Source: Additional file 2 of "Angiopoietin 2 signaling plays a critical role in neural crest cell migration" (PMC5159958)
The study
The authors label neural crest cells in living quail embryos, film them together with endothelial cells in the developing head, and test what the secreted ligand angiopoietin 2 does in neural crest migration.

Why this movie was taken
It is part of the basic description of the two cell populations, with no angiopoietin 2 perturbation described. It shows a Tie1:H2B-EYFP transgenic quail embryo in explant culture at the level of rhombomere 4 (r4), from roughly stage HH St11. Green: endothelial cell nuclei. Magenta: neural crest labelled before migration; the text indicates nuclear H2B-mCherry, but this movie's caption does not name the label. Confocal z-stacks, taken about every 8 min according to the methods. Top: dorsal view; bottom: transverse view of the same embryo. The opening frame shows a dorsal view in both panels. Its labels mark anterior, posterior, R4, neural tube and OV (otic vesicle). Scale bar 30 µm. A clock, probably h:min, reads 06:11 in the last frame.

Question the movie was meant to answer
How do neural crest and endothelial cells move at the r4 level, and where are they relative to each other over time?

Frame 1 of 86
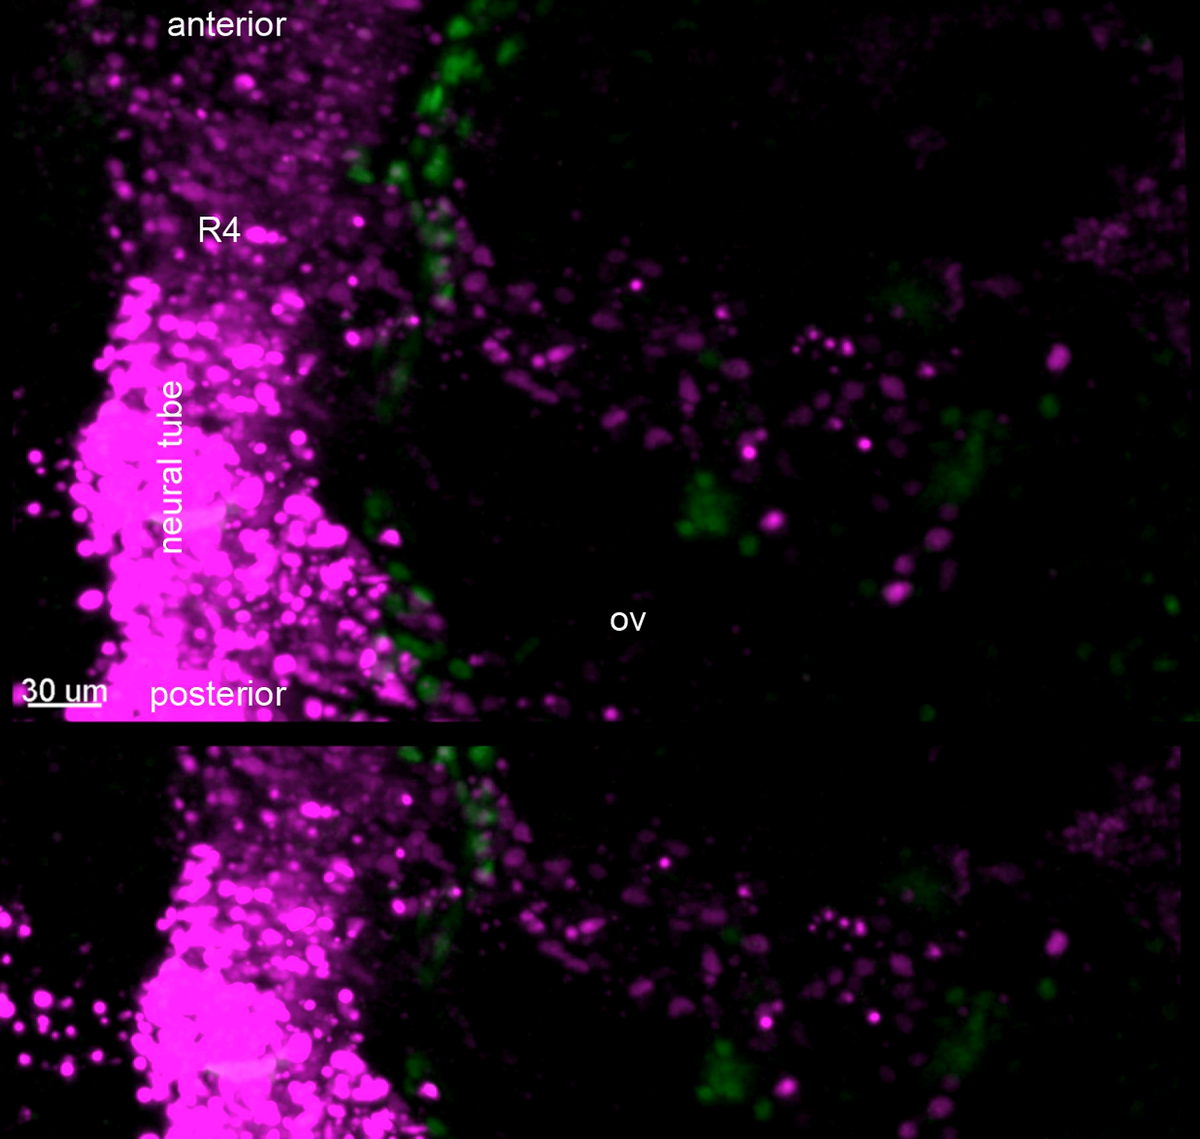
At the level of r4, two cell populations are building the head side by side. Neural crest cells leave the dorsal neural tube by an epithelial-to-mesenchymal transition and, as known from other avian work, travel as a stream in front of the otic vesicle toward the second branchial arch. Endothelial cells, whose nuclei carry Tie1-driven H2B-EYFP, come from mesoderm and assemble into vessels in the same mesenchyme. The movie asks whether one population leads, follows or mingles with the other.

Emigration from r4 is already well advanced: labelled crest cells, probably marked by nuclear H2B-mCherry, form a loose stream from beside the neural tube far out laterally. The otic vesicle region is nearly free of them, so the crest is confined to a corridor anterior to it. The neural tube keeps many labelled cells, brightest posterior to r4; these probably include neuroepithelial cells, so brightness there is not a count of crest. Endothelial nuclei line up along the neural tube, probably a forming perineural vessel or vein, and the stream crosses this row. Others sit in clusters among and beyond the lateral crest cells. The two populations therefore already share territory, but one time point cannot show who arrived first.

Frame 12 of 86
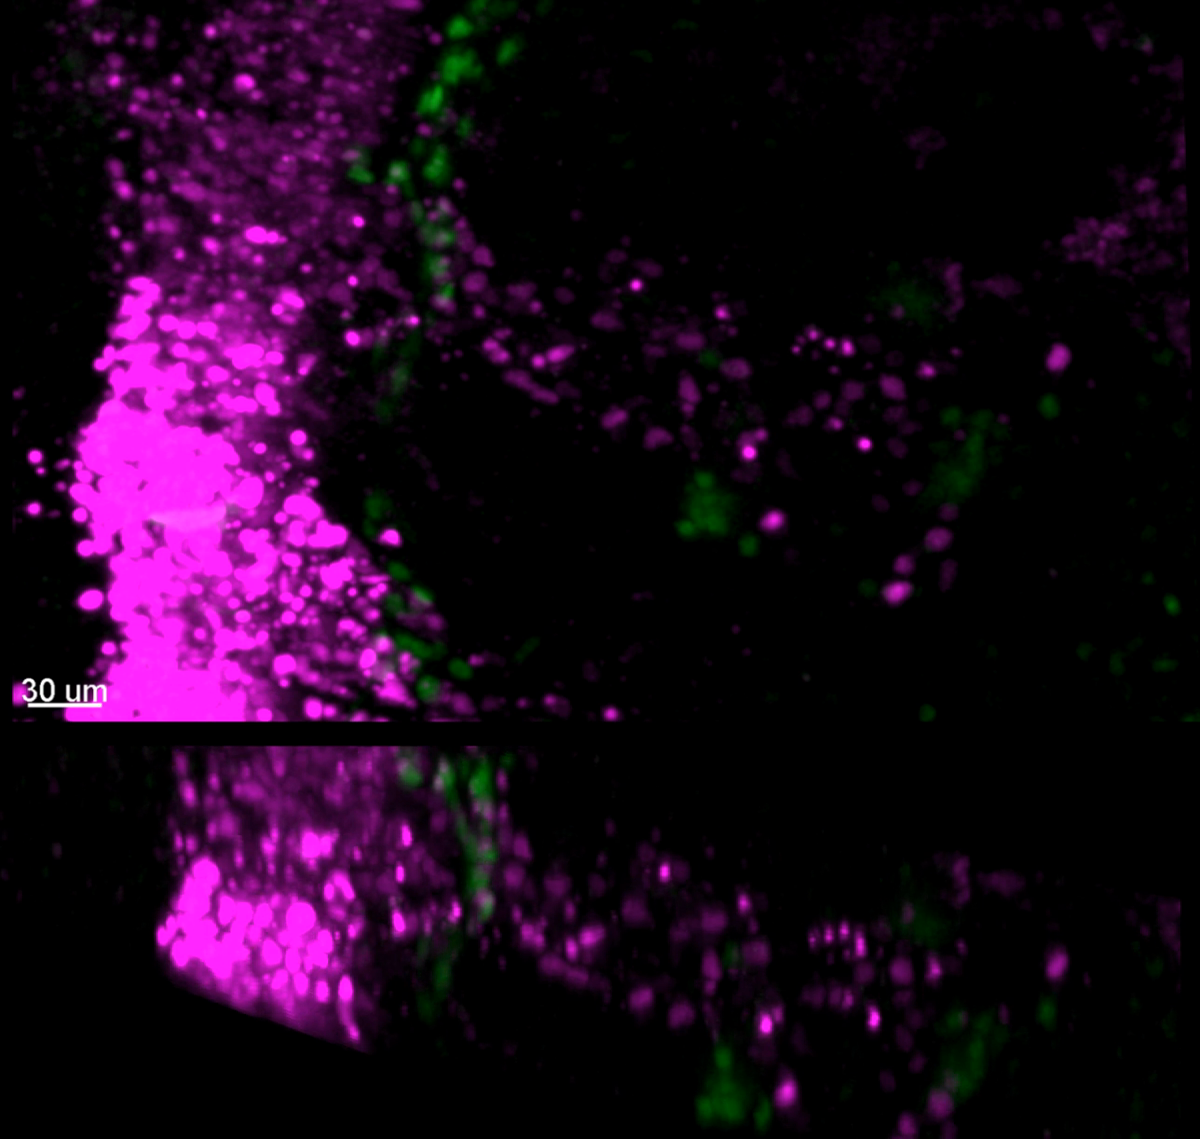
Neither population has moved, because the same time point is still on show: every crest and endothelial nucleus in the dorsal view holds its place. Migrating crest cells would be expected to change position and shape within a few 8-min stacks, so this stillness says nothing about their motility.

What changes is the view of the lower copy. Its posterior neural tube is cut away, which removes much of the brightly labelled tissue behind r4, and the rest starts to tip toward a transverse view. The endothelial row beside the neural tube now appears as a taller band, with the crest stream still emerging lateral to it. This suggests that the endothelial cells occupy some dorsoventral depth, although the stretching of nuclei along the viewing depth is probably mostly the confocal's poorer axial resolution. Depth matters here: crest cells that seem to cross the endothelial row from above could be passing over, under or through it, and this half-tilted view cannot yet tell which.

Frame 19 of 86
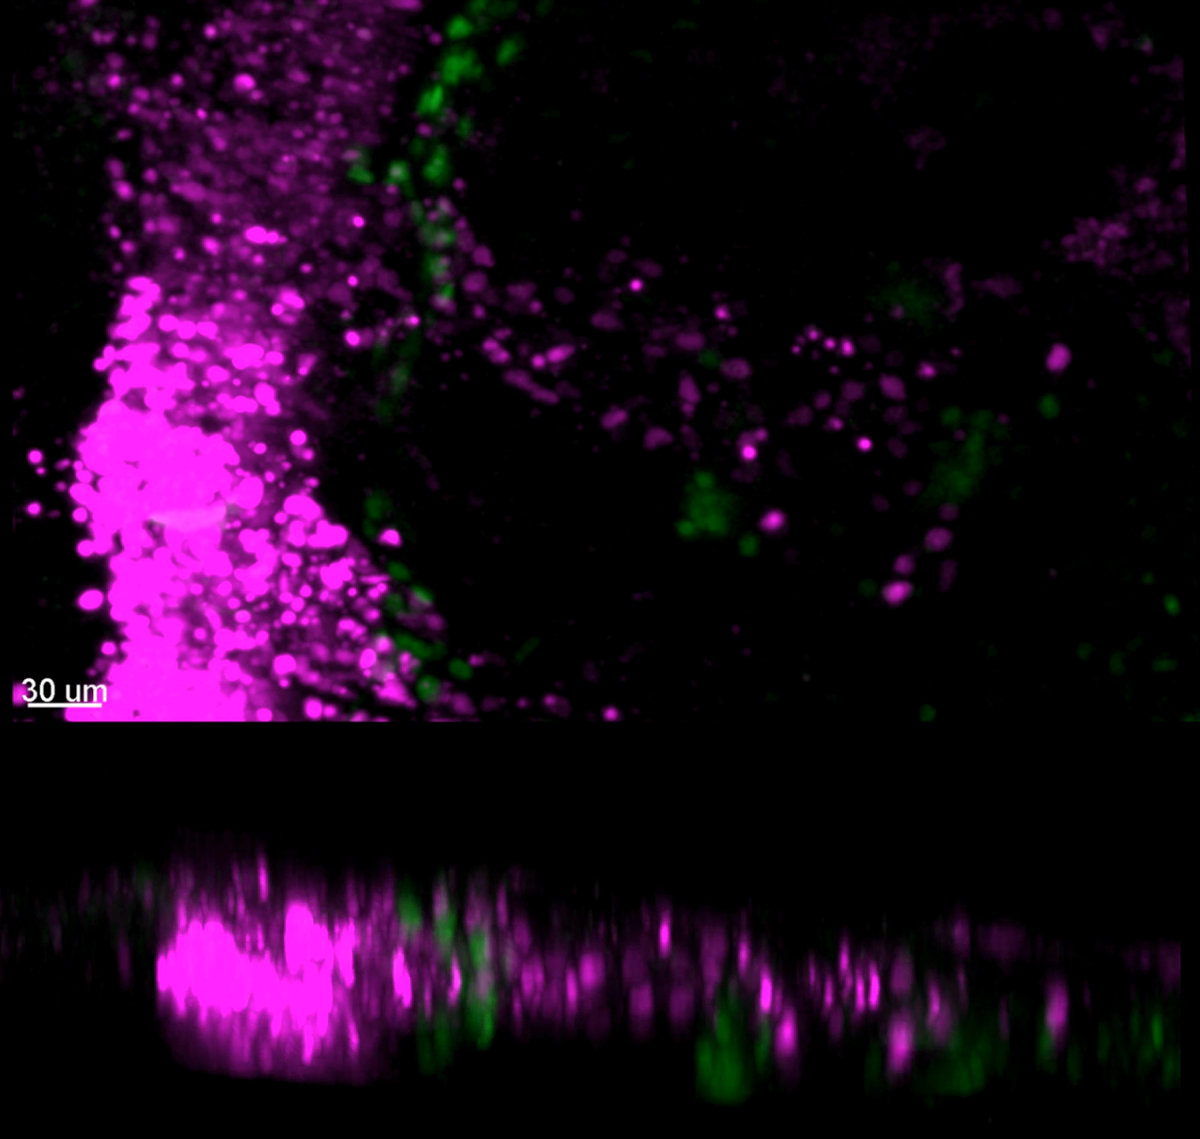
Both populations are still held at the first time point, so no migration is on show, but the nearly transverse view now reveals how they are layered. The crest stream runs laterally from the neural tube as a fairly shallow sheet. The endothelial row beside the tube spans much of the same depth, with crest nuclei at overlapping levels, so the stream does not simply pass above or below it. Crest cells may thread between endothelial cells, although this projection also superimposes cells from different anterior-posterior positions.

Farther out, the main endothelial clusters centre lower than most neighbouring crest nuclei, probably more ventrally if dorsal is up, with some overlap. This would fit crest moving through mesenchyme over deeper forming vessels. Axial blur still exaggerates nuclear height.

The tall endothelial band in the earlier note was partly the row's anterior-posterior length seen obliquely, since it shortens here as the tilt completes.

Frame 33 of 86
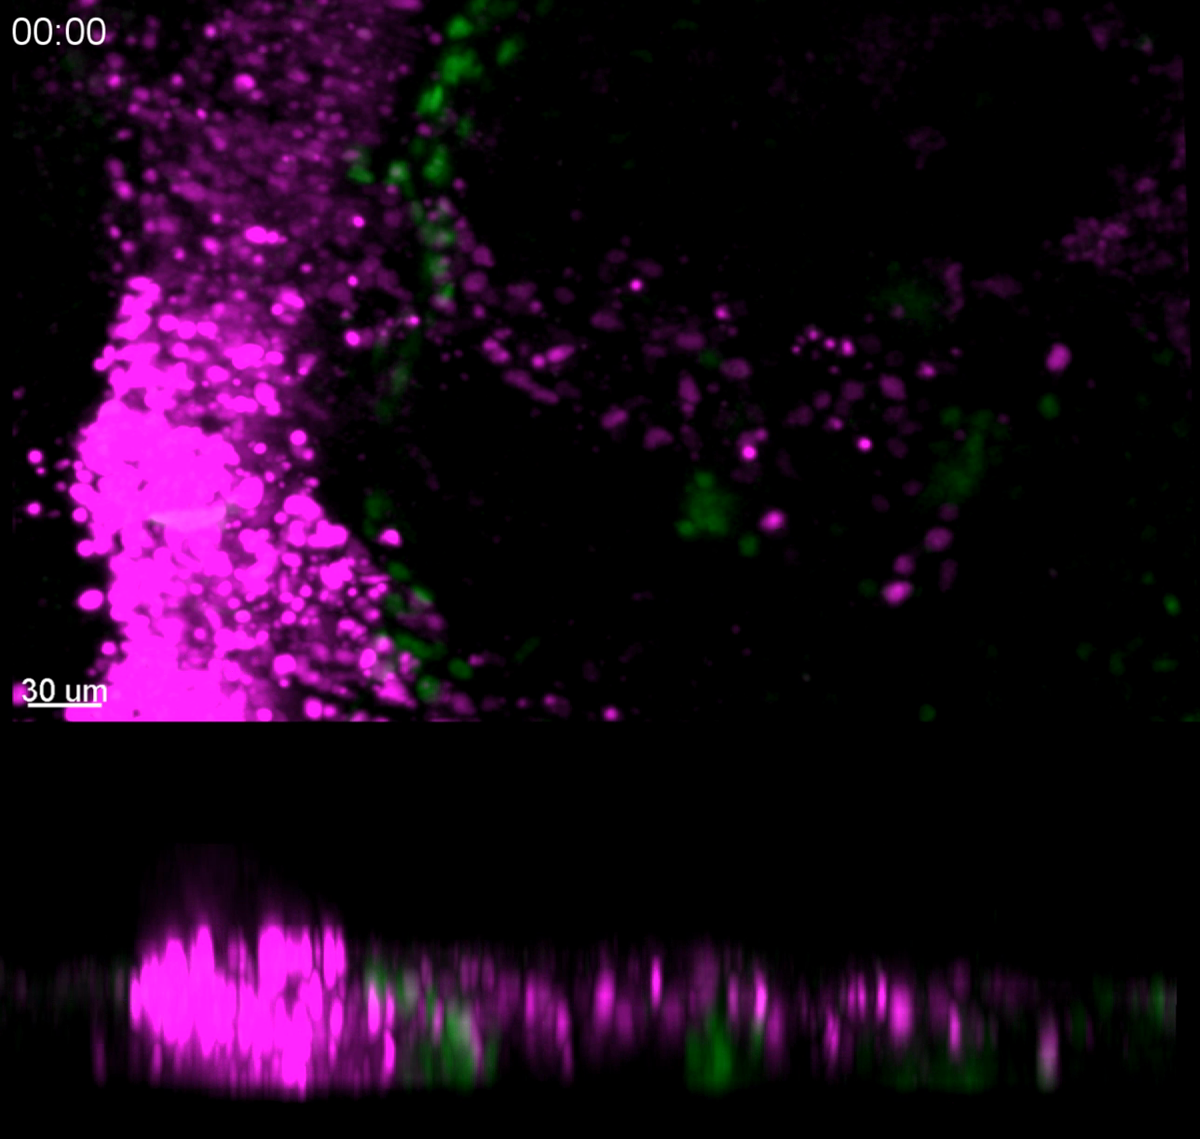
Crest and endothelial cells are still at time zero, with the clock at 00:00 and all nuclei in place, but the completed transverse view now shows their layering more reliably. The authors' labels, shown briefly in this interval, confirm that dorsal is up. Most crest nuclei therefore occupy the dorsal and middle mesenchyme, while the larger lateral endothelial clusters lie ventral to them. The separation is incomplete: a far-lateral crest nucleus lies deep, and some endothelial nuclei at the lateral edge sit dorsally.

The endothelial row beside the neural tube now lies mainly at middle to ventral levels, so its greater height in the previous note was partly residual tilt; it still overlaps the crest in projection.

The authors' arrows mark crest moving laterally and endothelial cells moving medially, a countercurrent not yet visible here. In other avian work, the neural tube secretes VEGF and recruits angioblasts into a perineural plexus, so similar attraction could probably drive the medial movement.

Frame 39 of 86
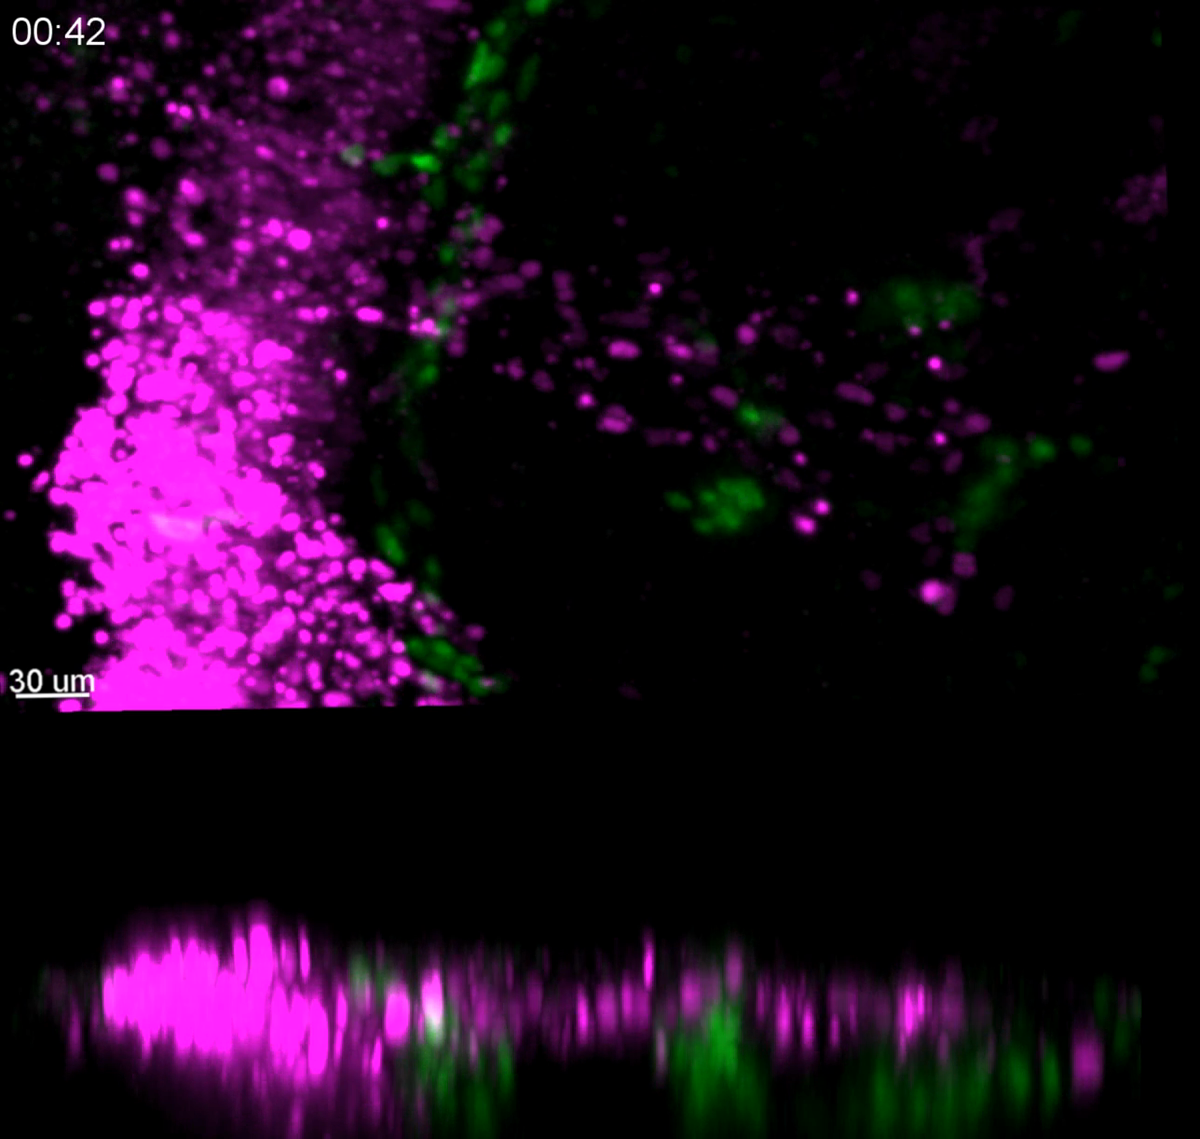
Crest cells are now advancing laterally, while no clear medial endothelial movement has appeared. Once a single shift of the whole field, neural tube included, between 00:07 and 00:14 is discounted, the far-lateral crest cell has moved outward by about 15 µm over 42 min and two beside the main endothelial clusters by about 8–9 µm; the lateral crest as a whole averages roughly 10 µm/h. The endothelial clusters, by contrast, stay almost in place after the same allowance, so the crest advance is mostly its own rather than shared tissue drift. The crest keeps its spaced-out corridor, with the otic side still sparse.

At the neural tube, a short file of crest nuclei leads into the endothelial row at r4, and their signals overlap in transverse view. This fits crest threading through the row but does not prove contact.

The endothelial clusters reach deeper from the first new time point. That jump is too abrupt for migration and probably reflects a deeper stack, so time zero underestimated how far they extend ventral to the crest. The added depth may also explain some newly visible endothelial nuclei, including one small group inside the crest stream.

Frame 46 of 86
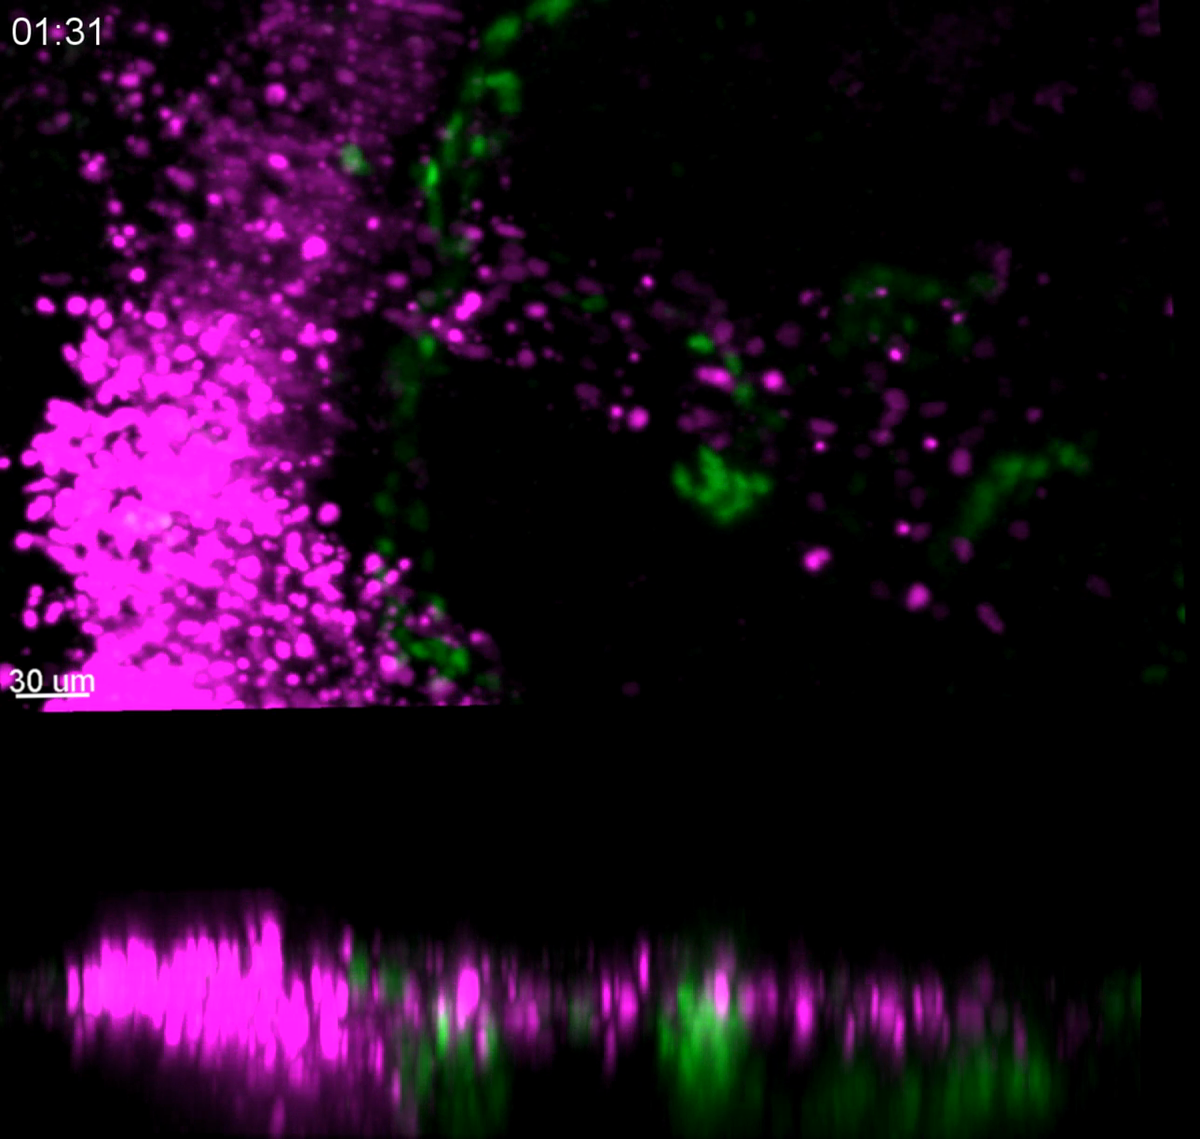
The two populations are now crossing in opposite directions. One bright crest cell leaves the neural tube edge, passes the endothelial row beside it at r4 and ends lateral to it, travelling about 40 µm in 49 min, with its fastest step early. The row stays nearly in place. In transverse view this nucleus ends mainly dorsal to the row's ventral endothelial cells, so it probably went over or through its upper part rather than beneath it.

Against this traffic, a faint endothelial nucleus moves medially through the crest stream. It can be followed without a break for nearly 50 µm, from just ahead of a short endothelial chain in mid-stream to about 60 µm from the row, so changing focus alone cannot explain it. Behind it, the chain's brighter front nucleus moves about 30 µm anteriorly and medially while the chain's rear lags, which suggests that endothelial cells are leaving for the neural tube one after another.

The far-lateral, deep crest cell leaves the field, while others wander: one beside the main endothelial cluster moves mostly posteriorly. Crest movement is thus directed overall but individually irregular. The main endothelial cluster remains almost stationary while changing outline.

